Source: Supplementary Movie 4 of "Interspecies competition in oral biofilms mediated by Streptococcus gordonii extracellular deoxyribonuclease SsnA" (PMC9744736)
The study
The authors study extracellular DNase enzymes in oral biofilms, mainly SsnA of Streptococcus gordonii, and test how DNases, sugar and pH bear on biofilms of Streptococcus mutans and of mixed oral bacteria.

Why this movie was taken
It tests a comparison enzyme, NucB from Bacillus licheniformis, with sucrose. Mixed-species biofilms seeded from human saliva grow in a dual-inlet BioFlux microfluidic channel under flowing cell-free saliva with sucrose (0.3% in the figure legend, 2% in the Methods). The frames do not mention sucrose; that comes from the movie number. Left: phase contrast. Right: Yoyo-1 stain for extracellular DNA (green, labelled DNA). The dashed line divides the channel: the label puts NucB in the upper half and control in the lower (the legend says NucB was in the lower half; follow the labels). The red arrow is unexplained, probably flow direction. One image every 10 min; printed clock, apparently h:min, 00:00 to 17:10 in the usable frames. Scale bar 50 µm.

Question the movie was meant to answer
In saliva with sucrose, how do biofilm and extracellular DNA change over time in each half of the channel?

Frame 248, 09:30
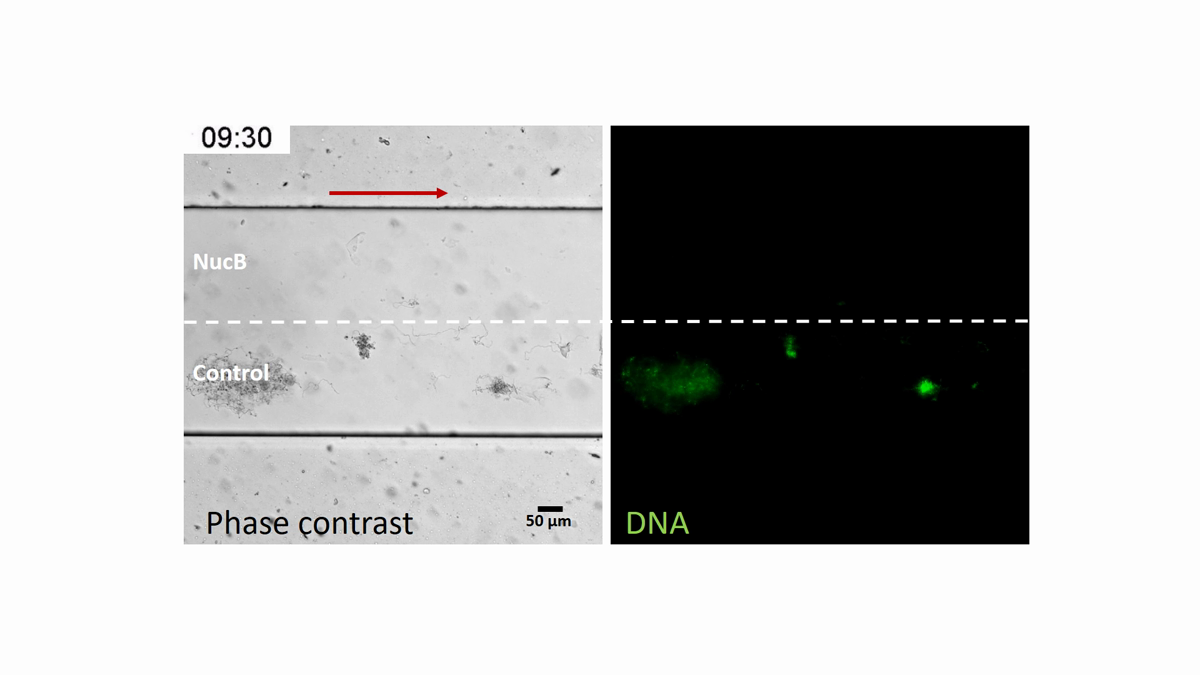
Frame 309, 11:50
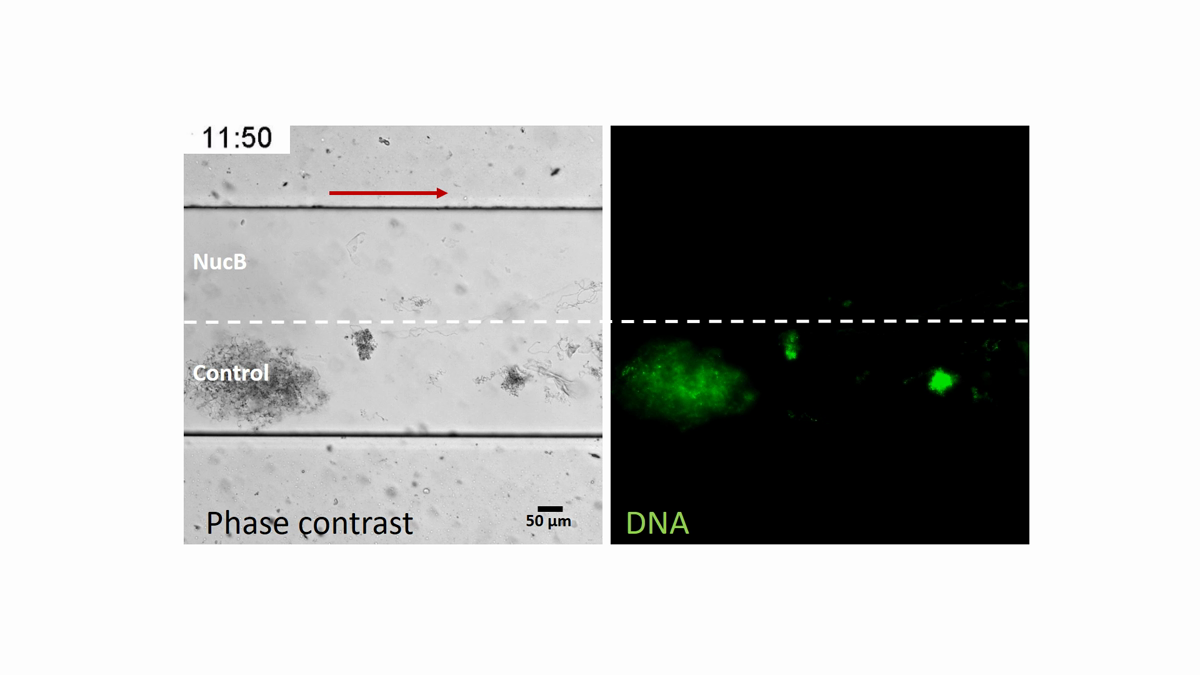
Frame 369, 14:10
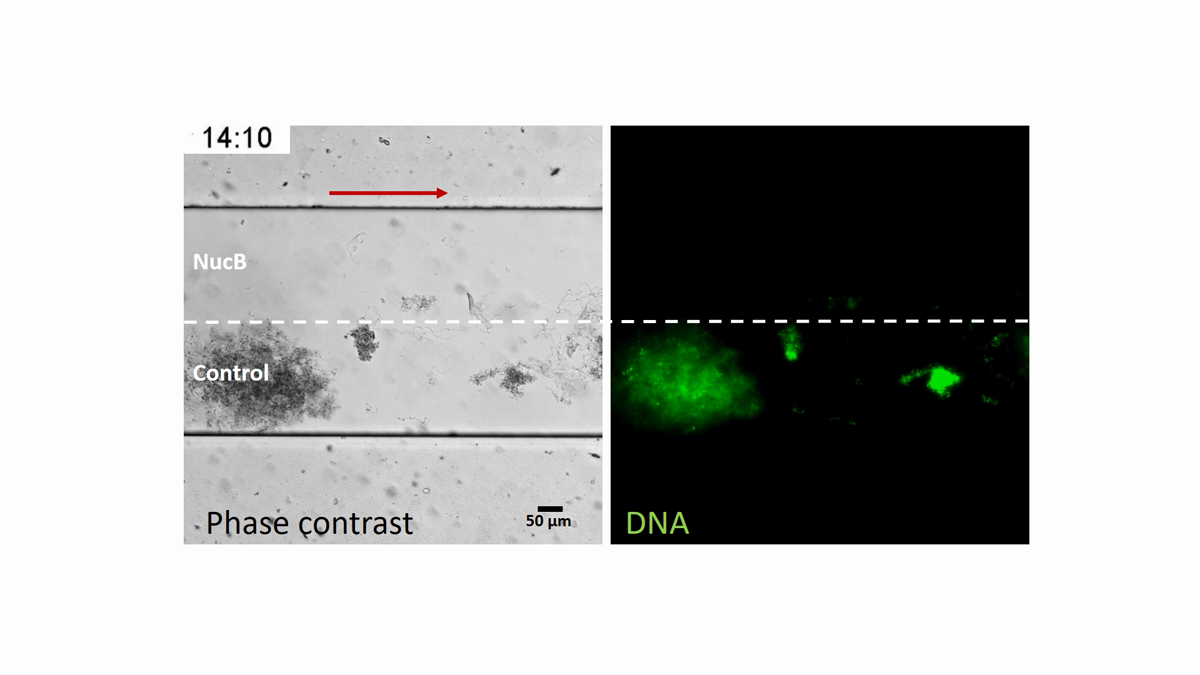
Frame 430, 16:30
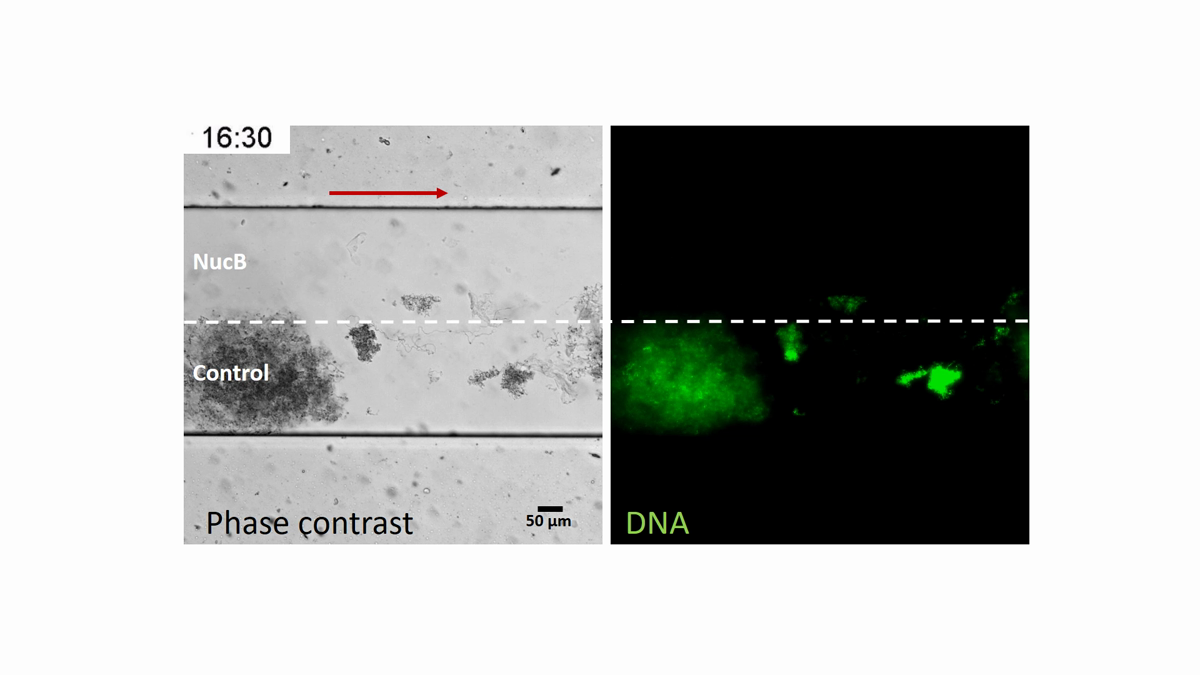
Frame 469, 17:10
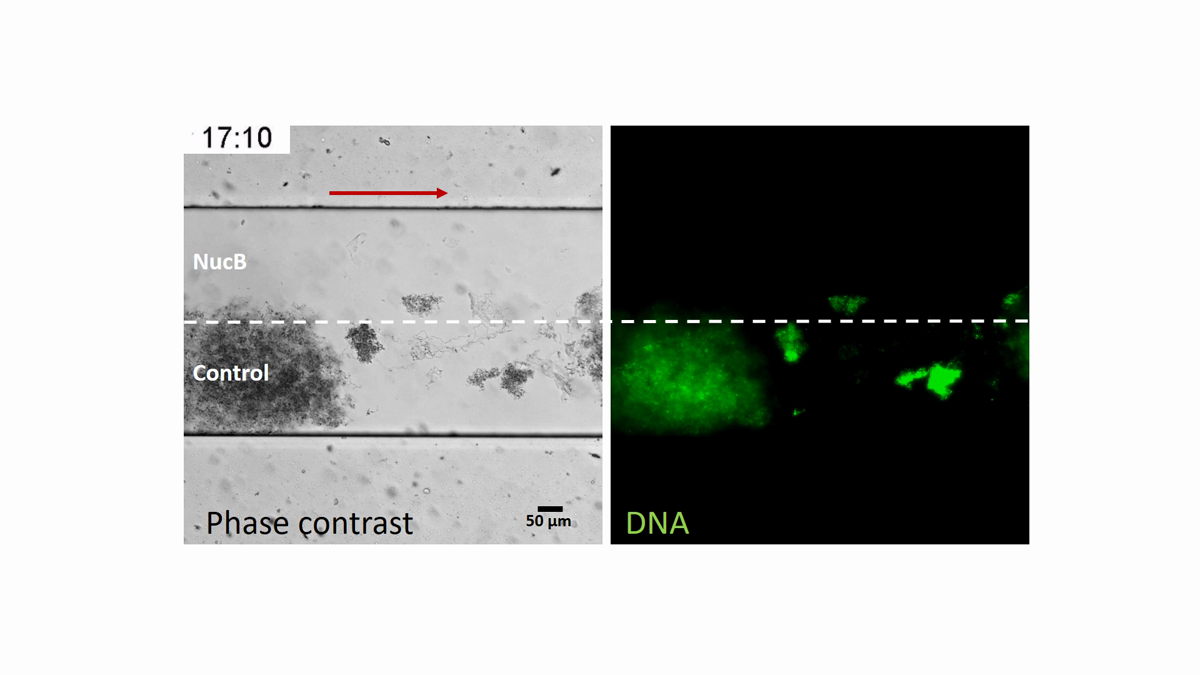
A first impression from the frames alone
DNA accumulation on the NucB side speeds up as the upstream control colony fills its half and reaches the border. Seen: the border patch fills in and its Yoyo-1 rises most strongly after 14:10, the period when the largest upstream colony touches the midline and pushes a fringe across. Inference: the bulky colony may divert control fluid over the dashed line, release acid that weakens NucB, shed DNA or glucan downstream, or shelter the patch from shear. The dashed line then need not be the true enzyme boundary late in the run. Simple exponential growth of the patch remains a good alternative.

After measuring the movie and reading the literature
DNA stain doubles in a NucB-side border patch
One small bacterial patch just inside the half of the channel labelled as receiving a DNA-cutting enzyme doubled its DNA stain per unit of biomass within about an hour, 1-2 h after a large untreated colony reached the border, but this is one event and the cause was not tested.

The tests that would settle the cause (a tracer in one inlet, a pH or enzyme reporter, repeats with and without an upstream colony) cannot be run on this movie. What follows is one patch, one colony, one field.

Just above the dashed line, in the half labelled NucB, a micro-colony grows into a compact patch. Its Yoyo-1 signal appears by about 7 h, six hours before the large upstream control colony reaches the border, so contact did not found it. Because the clock freezes at 17:10 while images continue, I counted images: 18.0 h.

The reader's observation holds. Patch DNA rises 571 units per hour at 10-12 h, 1,930 at 12-14 h and over 7,000 afterwards. Growth on a log scale quickens to 0.72 per hour near 14.7 h, then slows to 0.29, so no single exponential fits. Stain per phase darkness stays near 0.53 to 14.3 h and reaches 0.92 by 15.3 h, while control colony A is flat; neither gain nor biomass alone explains it. All four darkness bins show the step.

The big colony reaches the line at about 12.7-13.3 h, before the step. Counting regions, growth quickens in 2 of 2 NucB-side objects and 0 of 6 control regions; stain per darkness rises at least 1.5-fold in 3 of 4 NucB-side tiles against 3 of 28 control tiles. That favours something local to the NucB-side border and weakens my first preference, simple maturation. The numbers are small, tiles share colonies, and the second NucB-side object may be control material growing across.

Much also counts against loss of enzyme through the colony. No front crosses the patch, and its downstream columns brighten first. The colony's fringe expands most while patch growth slows. Before the step the patch was only modestly below A, though control colonies differ several-fold. A pale film on the NucB side stays dark. One control cluster tail rises 2.5-fold without enzyme to lose. In Movie 3, one NucB-side mass brightens before its control side, while one dense NucB-side colony stays at 0.03-0.10.

I put late loss of enzyme exposure from any cause at about 45%, diversion by the colony at about 20%, and delayed maturation at about 40%.

The paper plots a small late NucB-half rise (Fig. 8d) and shows the patch in a mirrored image (Fig. 8c); the passages read do not comment. The patch supplied 79-86% of NucB-half signal at 13-15 h. The practical caution, for this field, is that the half-channel average includes border growth whose enzyme exposure is unknown.

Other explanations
1. Delayed maturation of a slow-starting micro-colony (DNA release or dye-permeable dead cells), contact coincident: about 40%. For: patch predates contact by about 6 h; one control cluster tail (Btail) rises 0.92 to 2.28 from 13 to 16 h with no enzyme to lose, and nearby empty floor reads 0.37 against 32.9, so this is not simple glare. Against: such rises are rare in control (3 of 28 tiles) and 0 of 6 control regions re-accelerate. My earlier use of a second small control cluster is withdrawn: too few pixels at 13 h.
2. Diverted control fluid: about 20%, as above. Movie 3 shows one NucB-side mass brightening before its control side, so contact by a control colony is not needed.
3. Inlet imbalance or enzyme loss over 18 h: about 12%, untested.
4. Acid weakening NucB: about 5%. Optimum pH 7.5 is reported for B. subtilis NucB; no pH reading here.
5. Shear shelter, shed DNA or glucan: about 8%. Colony A lay between from about 5 h, so shelter need not start at contact.
6. Display or merging artefact: about 15% for the right-edge spot; about 3% for the patch, whose step persists in dark bins.
Percentages overlap between headings and are judgements.

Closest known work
Nearest, opened: PMC9744736, same experiment; it plots the small late NucB-half rise and pictures the patch. Left as new: the local time course, the step in stain per biomass and its order after colony contact.
PMC12089357 (opened): eDNA pockets in dental biofilms resist DNase I, and mature biofilms resist more than young ones; same idea of residual DNA under enzyme, but different enzyme and no co-flow.
PMC5758888 (opened): NucB structure; quotes pH optimum 7.5 for B. subtilis NucB.
PMC3001887 (opened): NucB disperses 24 h biofilms in wells; no flow interface.
PMC10710452 (search listing only): eDNA release by lysis builds streamers under flow; different organism.
PMC6127218 (search listing only): S. mutans eDNA level depends on cell number.
A limited search found no paper on a colony moving a two-stream enzyme boundary.

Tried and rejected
Global gain change: rejected, A flat 13-16 h. Stage drift: rejected. One constant exponential for the patch: rejected. Biomass alone: rejected, ratio doubles. General late brightening of all colonies: rejected, control median fold 1.0 and 3 of 28 tiles at 1.5-fold or more; this lowered my first estimate for maturation. Moving front across the patch: not seen. Fringe size driving patch growth rate: not supported. Not possible here: flow tracer, pH, enzyme activity, viability, replicate fields.

